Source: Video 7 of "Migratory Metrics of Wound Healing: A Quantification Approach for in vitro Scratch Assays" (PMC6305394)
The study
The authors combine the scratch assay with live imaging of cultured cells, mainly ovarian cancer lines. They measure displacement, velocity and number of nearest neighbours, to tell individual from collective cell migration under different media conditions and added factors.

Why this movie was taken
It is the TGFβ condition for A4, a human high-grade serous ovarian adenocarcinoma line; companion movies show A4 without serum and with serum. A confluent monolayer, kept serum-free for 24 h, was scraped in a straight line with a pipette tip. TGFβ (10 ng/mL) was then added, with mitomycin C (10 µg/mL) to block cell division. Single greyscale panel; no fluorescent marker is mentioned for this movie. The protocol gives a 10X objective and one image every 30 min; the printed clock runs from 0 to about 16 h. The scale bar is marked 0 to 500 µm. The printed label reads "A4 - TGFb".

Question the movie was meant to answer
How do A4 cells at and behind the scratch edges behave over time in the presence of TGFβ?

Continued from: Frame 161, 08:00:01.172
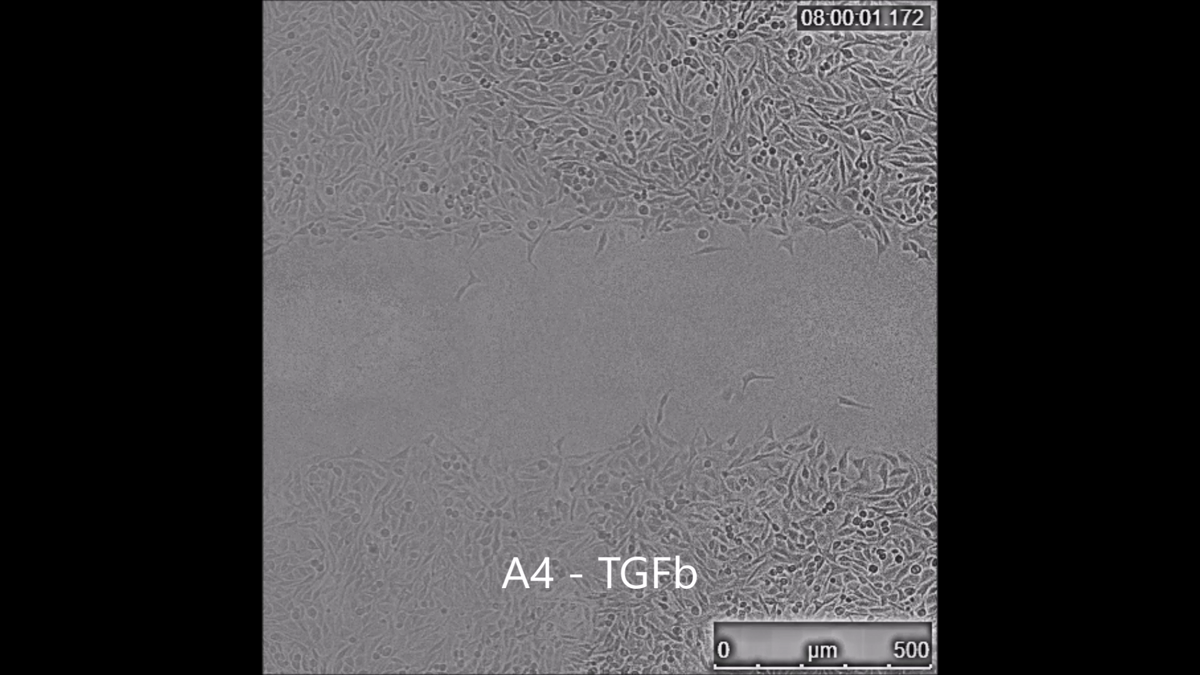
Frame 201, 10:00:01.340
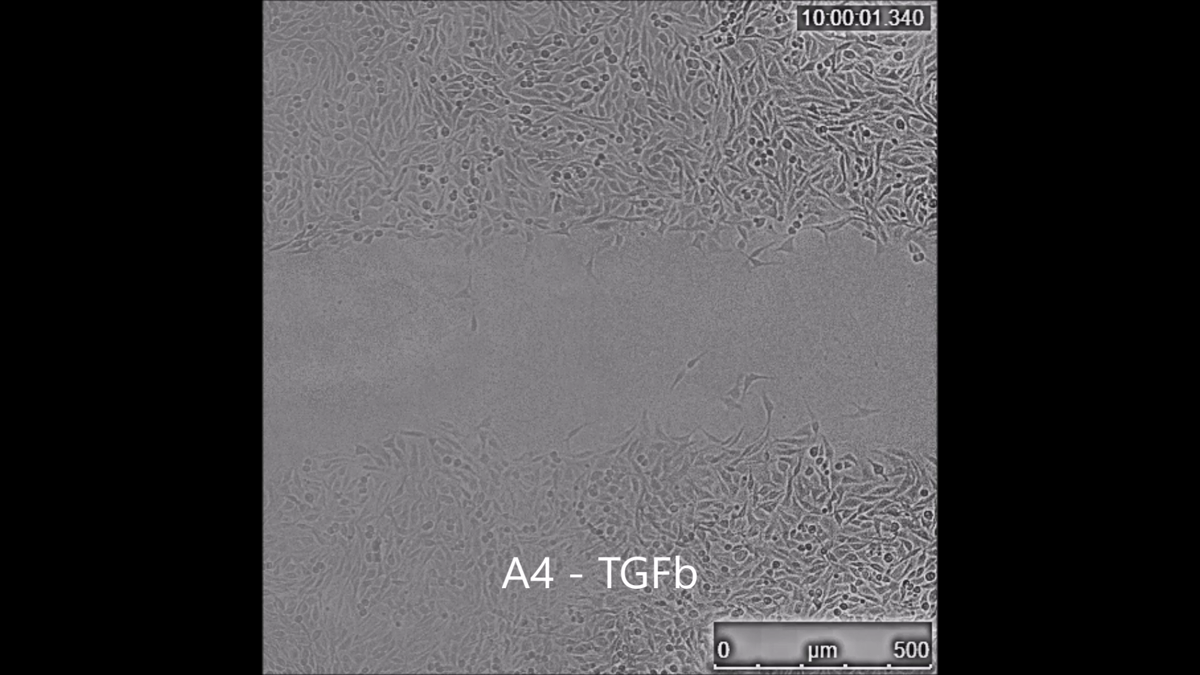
The A4 cells that lead outward are now leaving as linked pairs, while most of both borders barely advances. The midway lower cell and the spindle behind it travel end to end; the follower's tail to the sheet is gone by 9:00, and the leader's body covers roughly 100–110 µm in two hours with the follower still at or near its rear. Contact with the sheet is therefore not required for outward persistence, but contact between the two cells may still support it.

The upper escapee resolves into two cells by 9:00: a compact spindle that heads outward again and a triangular one left behind. They probably came out together, since no rounding was seen between them.

Steering still varies. The lower leader's tail, drawn out about 100 µm to the border at 8:30, is gone by 9:00; the cell then broadens after a short sideways shift. A spindle off the upper margin slides roughly 100 µm along the wound and meets neighbours. Persistence probably depends on how stably each cell maintains a single Rac-active front.

The rounded upper border cell became a pair within 30 minutes, then re-spread, supporting mitosis over detachment. At least two more pairs form at that margin by ten hours.

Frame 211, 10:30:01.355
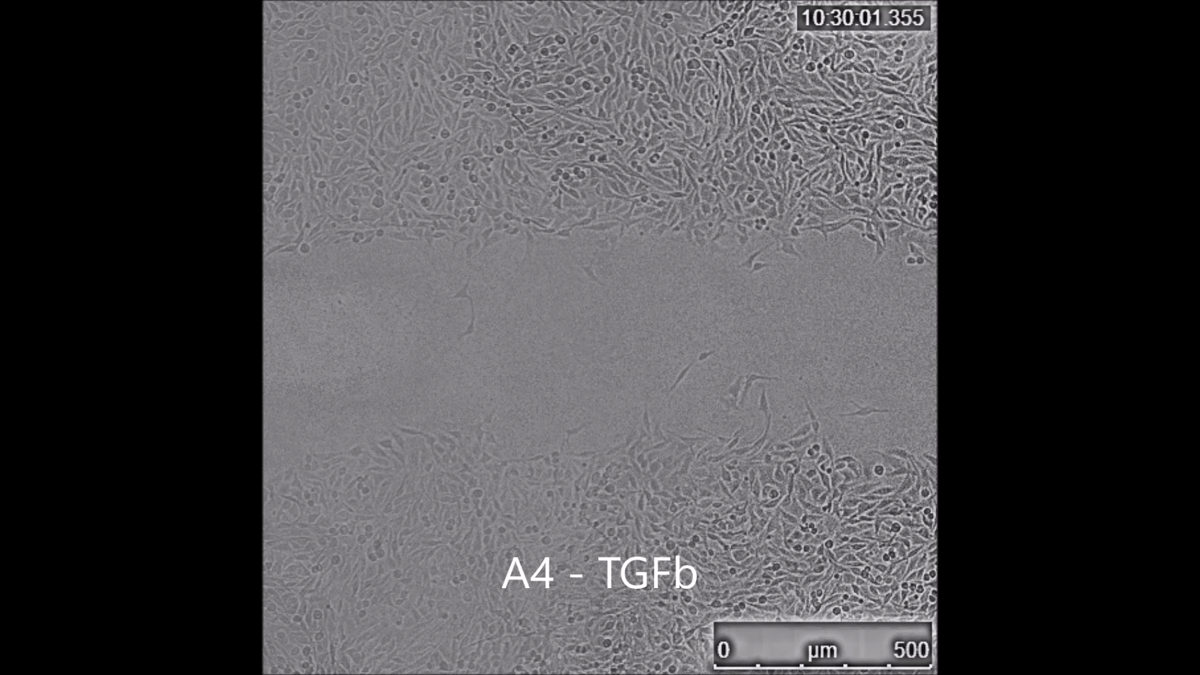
The leading A4 cells stay mobile without steady steering, and some apparently free cells keep fine links to others. The detached leader from the midway lower front gains about 25 µm but veers along the wound, so its recent outward persistence is already faltering. The spindle behind it stretches from roughly 50 to 80 µm with little body travel, probably because its front advances before its rear adhesions release, and a narrow space opens between the two.

The upper escapee moves only about 15 µm and bends its front sideways. A thin strand visibly joins it to the triangular cell behind: this could be a tail retained as the two parted, or a renewed contact between motile cells.

The borders barely advance. Border cells on both sheets round up, probably entering mitosis, and a rounded pair below the upper margin stays paired while turning. TGFβ's contribution remains inseparable from the wound response.

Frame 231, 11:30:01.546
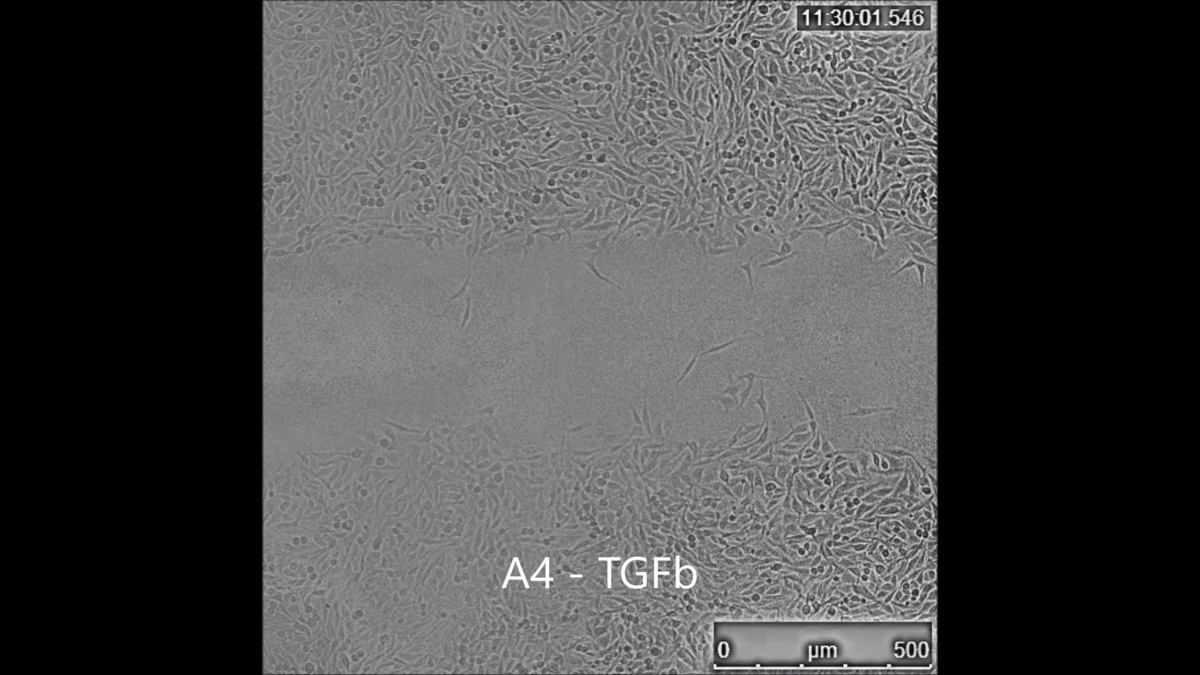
Recently divided A4 cells are becoming migratory, while the established leaders change partners more than they gain ground. The rounded pair below the upper margin spreads within 30 minutes and is soon two angular cells with pointed processes reaching into the gap. On the lower border, a round cell becomes a pair that starts to elongate. Such daughters probably rebuild integrin adhesions and polarity as they leave mitosis, so residual division can supply edge cells despite mitomycin C.

The strand behind the upper escapee disappears early, but the escapee slips back roughly 20 µm beside its triangular partner. Losing the link thus did not propel it forward; recoil or contraction could explain this. Near the lower front, the leader stretches and slides along the wound, while its follower frees its rear, advances about 30 µm and nearly touches it: following, not proven towing.

Another cell off the upper margin extends its tip about 40 µm, and two neighbouring cells separate on divergent headings. A lower-front spindle, still tailed to the sheet, reaches the isolated group at about 11:00 and touches it. Both borders remain nearly stationary.

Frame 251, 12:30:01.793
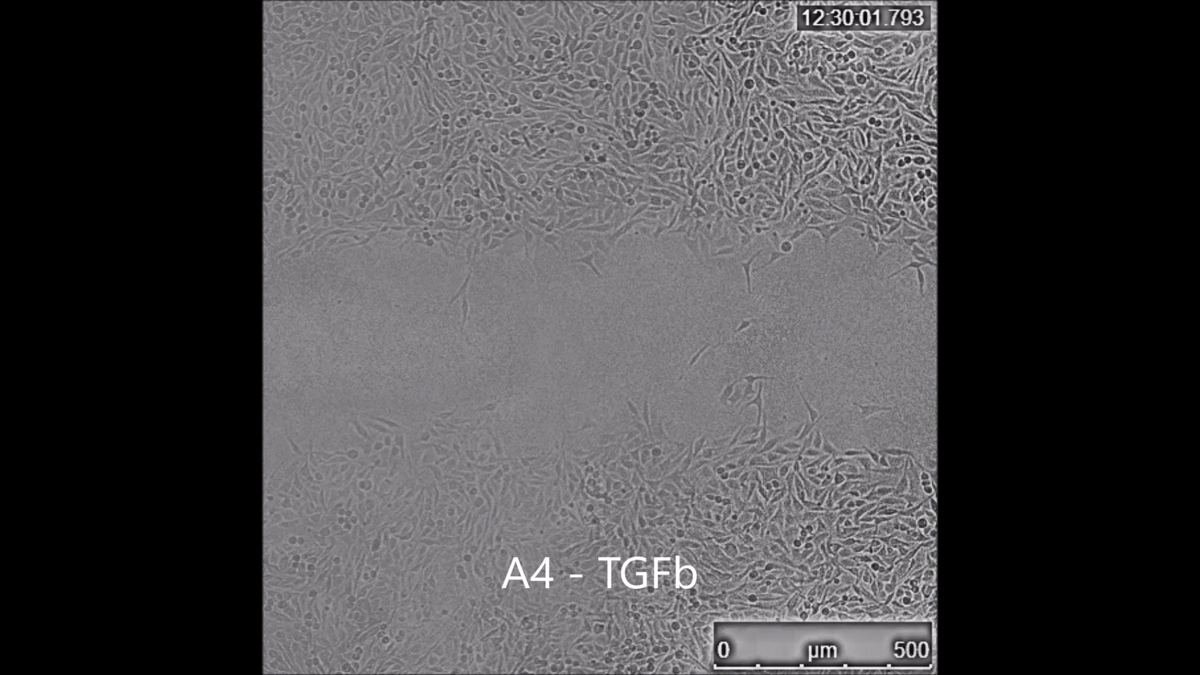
The free A4 cells alternate between stretched and shortened travel, and shape and speed come apart. Among the paired spindles in the gap, the stretched leader moves about 30 µm in the first half hour, then shortens as its body gains another 45 µm obliquely towards the upper sheet. Its follower gains about 30–40 µm over the hour and keeps thin processes at both ends, so the two separate, weakening the idea of towing. Rear adhesions probably release once tension builds.

Elsewhere protrusion is reversed. The upper cell that had just extended withdraws its long front by roughly 50 µm and becomes three-pointed, as expected if competing Rac-active fronts replace one. The upper escapee lengthens its tip but hardly travels, staying close to its triangular partner.

Two round lower border cells are tight pairs by 12:00 and their halves move apart by 12:30, while an upper border cell rounds up and remains single, probably in mitosis. The lower-front cell that reached the isolated group still touches it, bridging it to the sheet. Both borders still barely advance.

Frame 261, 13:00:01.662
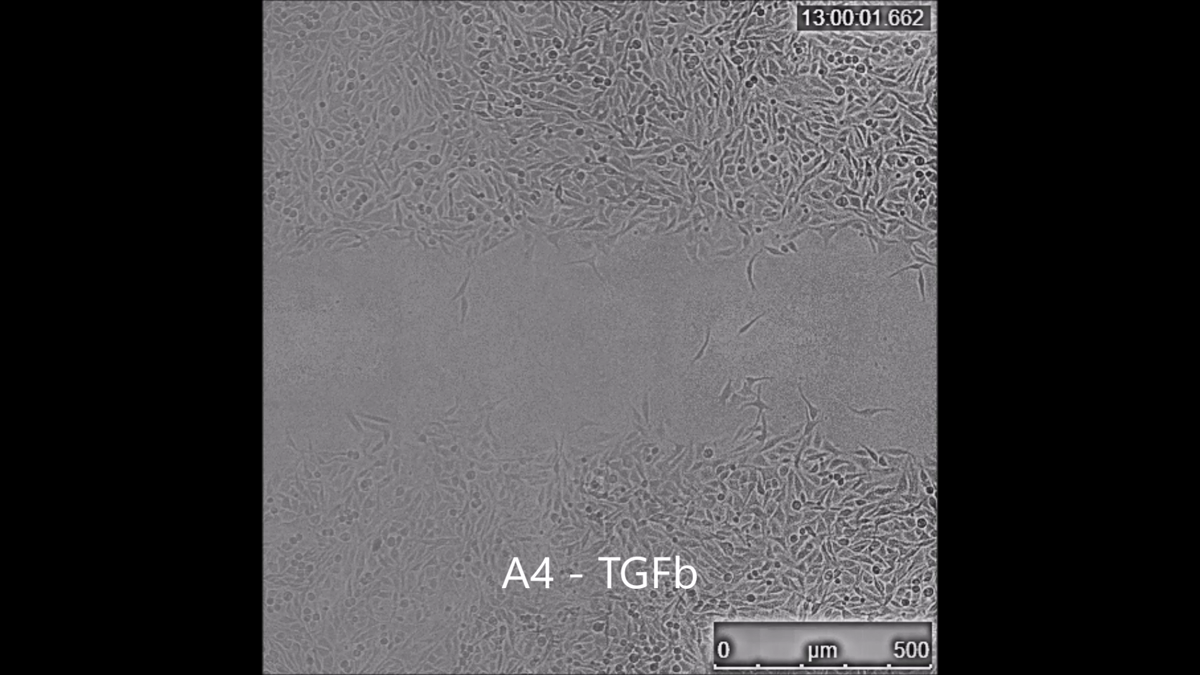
The free A4 cells are back in the extension phase of their cycle: the leader that shortened now stretches to roughly twice its length, while its body shifts only about 20 µm. Its front has probably advanced while its rear adhesions still hold, so tension is building again. The follower also moves only about 20 µm and turns more directly across the gap, still separate from the leader.

Off the upper margin, branched cells resolve differently. One forked cell becomes a single curved spindle, as expected if one Rac-active front wins and contractility withdraws the losing branch, yet it gains almost no ground, so regaining polarity does not immediately produce travel. The three-pointed cell farther along keeps all its points and lengthens a sideways arm. The upper escapee's tip pulls back roughly 25 µm beside its partner.

The single round upper border cell is now a tight pair of smaller cells, which supports my mitosis reading. At the isolated group, the bridging lower-front cell looks branched and bunched but still appears connected. Both borders remain nearly stationary, so exploration by a few cells still contributes little to closure.

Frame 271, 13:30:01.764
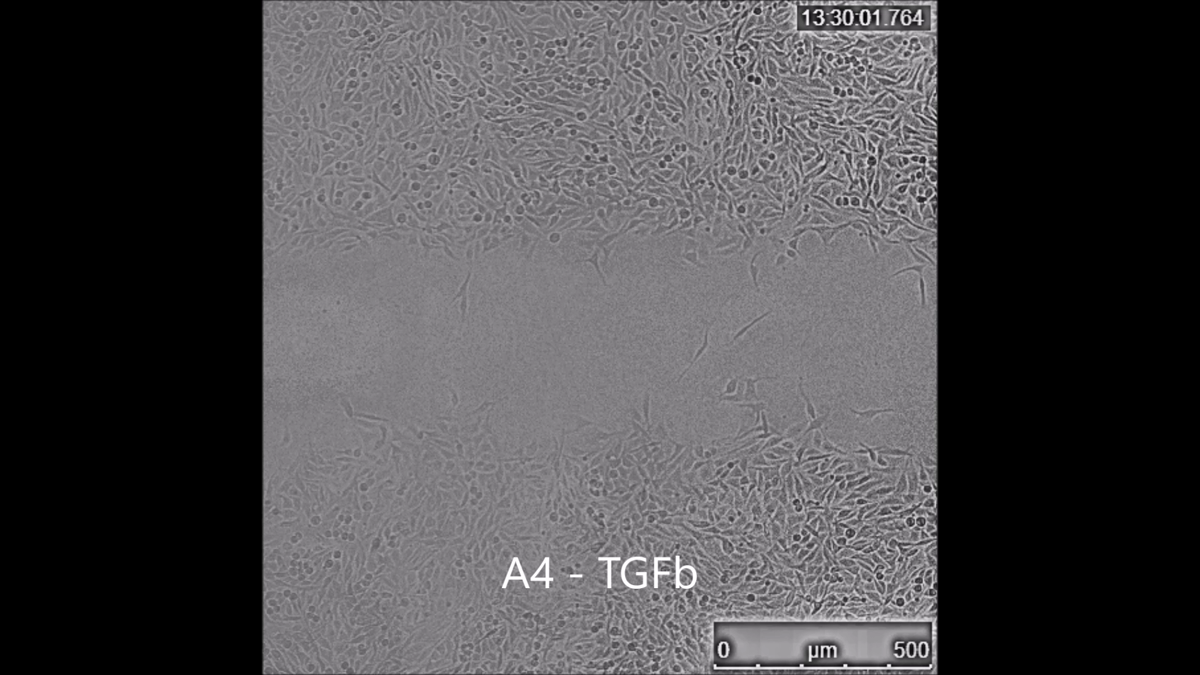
The free A4 cells are still in the extension phase: the leader and its follower lengthen from roughly 80 µm to more than 100 µm, while their bodies hardly move. The leader gains length at both ends and the follower mainly at the end facing the lower sheet. Actin growth is therefore probably working against adhesions that hold the cell body, and opposed ends can share protrusive activity. This softens my view that only the front advances over a fixed rear.

The curved upper spindle also stays put, so half an hour of single-axis polarity has still not produced travel. Farther along that margin, a border cell extends some 40 µm and nearly meets the detached three-pointed cell, probably by ordinary exploration, with no sign of towing. Nearby, a border cell has rounded up.

Behind the margin, a large round cell splits into a tight pair, and a round lower border cell now appears paired too, so mitosis continues. Both edges remain nearly stationary.

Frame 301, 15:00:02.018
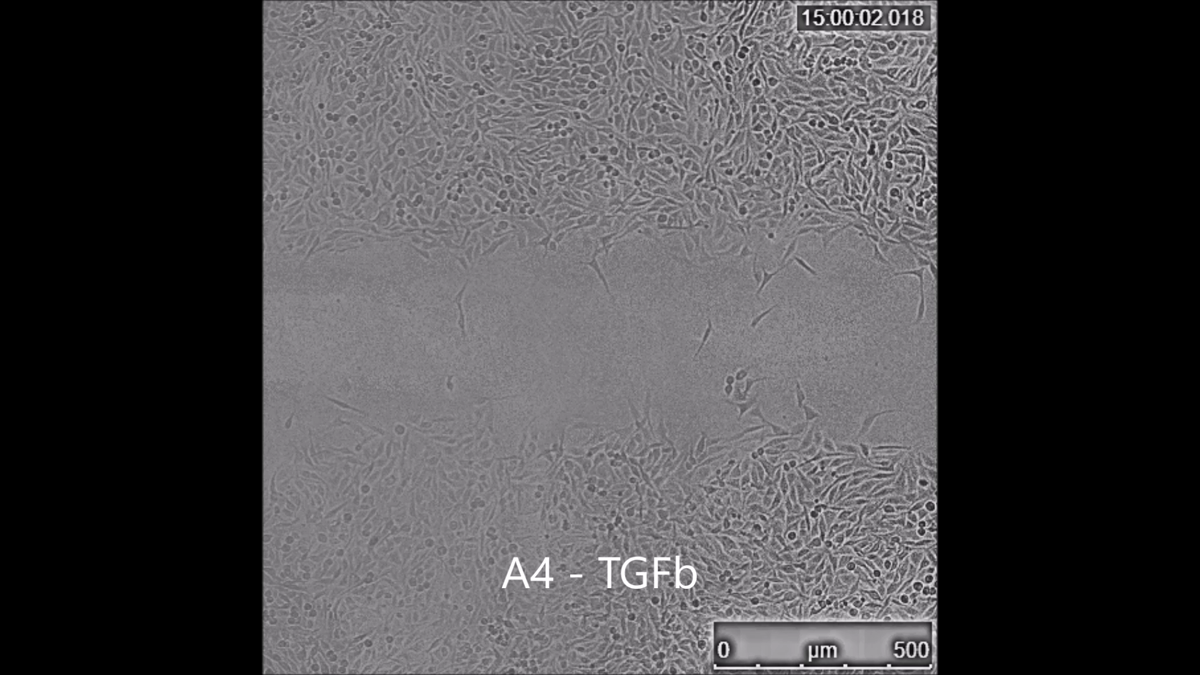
The free A4 cells complete another traction cycle: the leader stretches to roughly 140 µm by 14:00, then shortens to about half that by 15:00 while its body gains about 35 µm toward the upper sheet. The follower also shortens, then advances about as far. This supports tension stored during extension and spent when adhesions at one end let go, in a gradual release. The upper escapee advances by a similar distance.

Two rounded, closely apposed cells below the upper margin, possibly daughters, spread and part on opposite headings, from about 30 to 90 µm apart. One becomes a free spindle. The other branches and touches the curved spindle, which still does not travel, so dispersal and new contact occur side by side.

In the isolated group, a cell has rounded by 14:00, and compact round bodies, two of them tightly paired, are now present. Division probably occurs there too, so it needs no sheet. Both borders remain nearly stationary.

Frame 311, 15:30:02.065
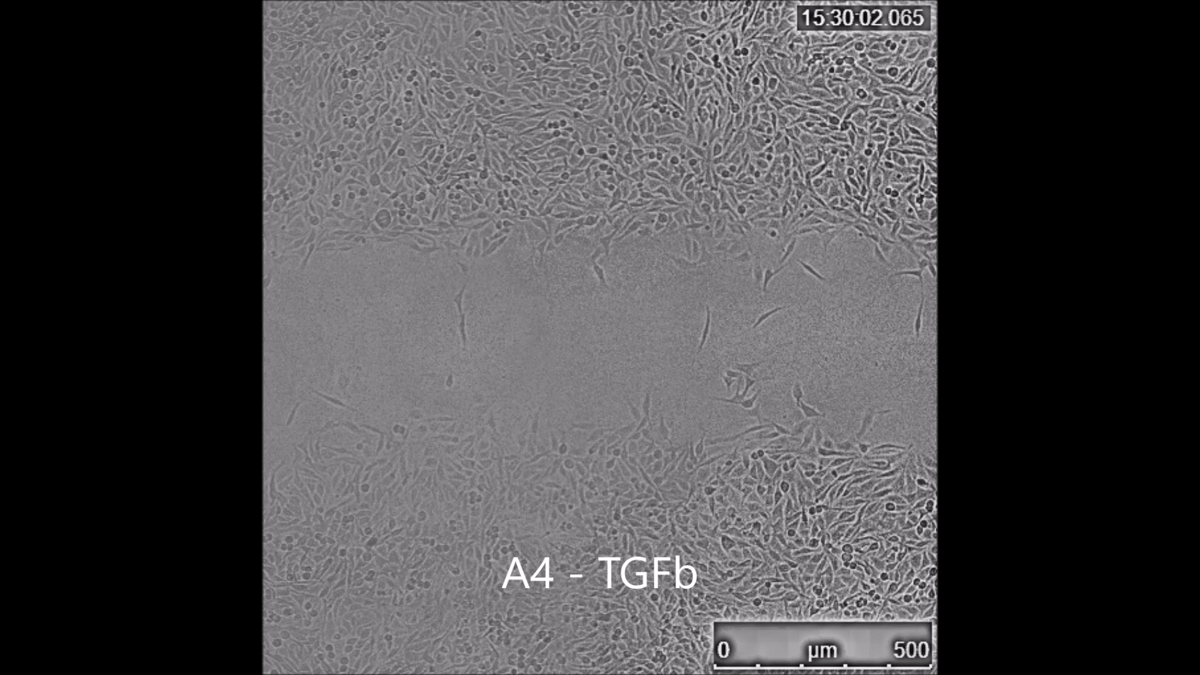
The small isolated A4 group has moved from rounding back to spreading: the compact bodies and tight pair present at 15:00 have become flattened, angular cells with pointed processes by 15:30. This supports mitosis outside the sheet and argues against death, since dying cells would not be expected to re-adhere. The bridge from this group to the lower sheet has thinned to a pale, flat cell with a faint tail, so that contact is weakening but not clearly broken. On the lower border, another round cell has become a pair.

The free cells are no longer in step. The leader lengthens from about 70 to 85 µm over a nearly fixed rear, while its follower's body shifts roughly 30 µm toward the upper sheet as it turns more directly across the gap, so their cycles run independently.

Near the upper margin, one spindle advances its tip about 35 µm and draws away from the branched cell it had touched, probably by rear release. The curved spindle and its branched neighbour stay linked and stationary, and both borders still barely advance.

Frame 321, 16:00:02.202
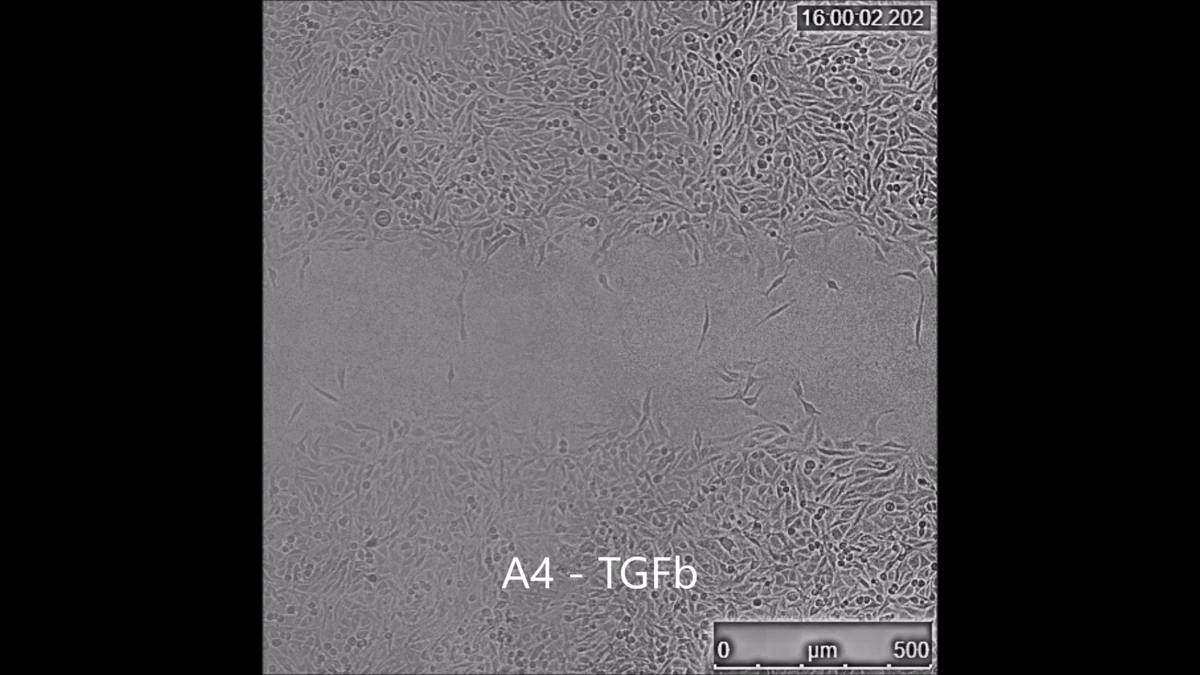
The free A4 cells are trading length for travel again, each on its own schedule. The spindle that drew away from its branched neighbour near the upper margin shortens from about 70 to 35 µm while its body moves roughly 55 µm, obliquely along the wound and outward, as expected when rear adhesions let go. A cell farther along that margin loses its hooked tail and slips about 20 µm clear of the sheet. The leader and follower instead lengthen to about 100 and 115 µm with little travel. The branched cell narrows into a spindle, so its spread state was temporary.

On the upper border, one round cell becomes a pair and another rounds up, so division probably persists.

The gap is still some 440–465 µm wide between the continuous borders, and less where single cells reach in. Against about 590 µm at the start, "nearly stationary" borders have crept inward slowly. By 16 hours the wound remains open, with scattered individual movement.

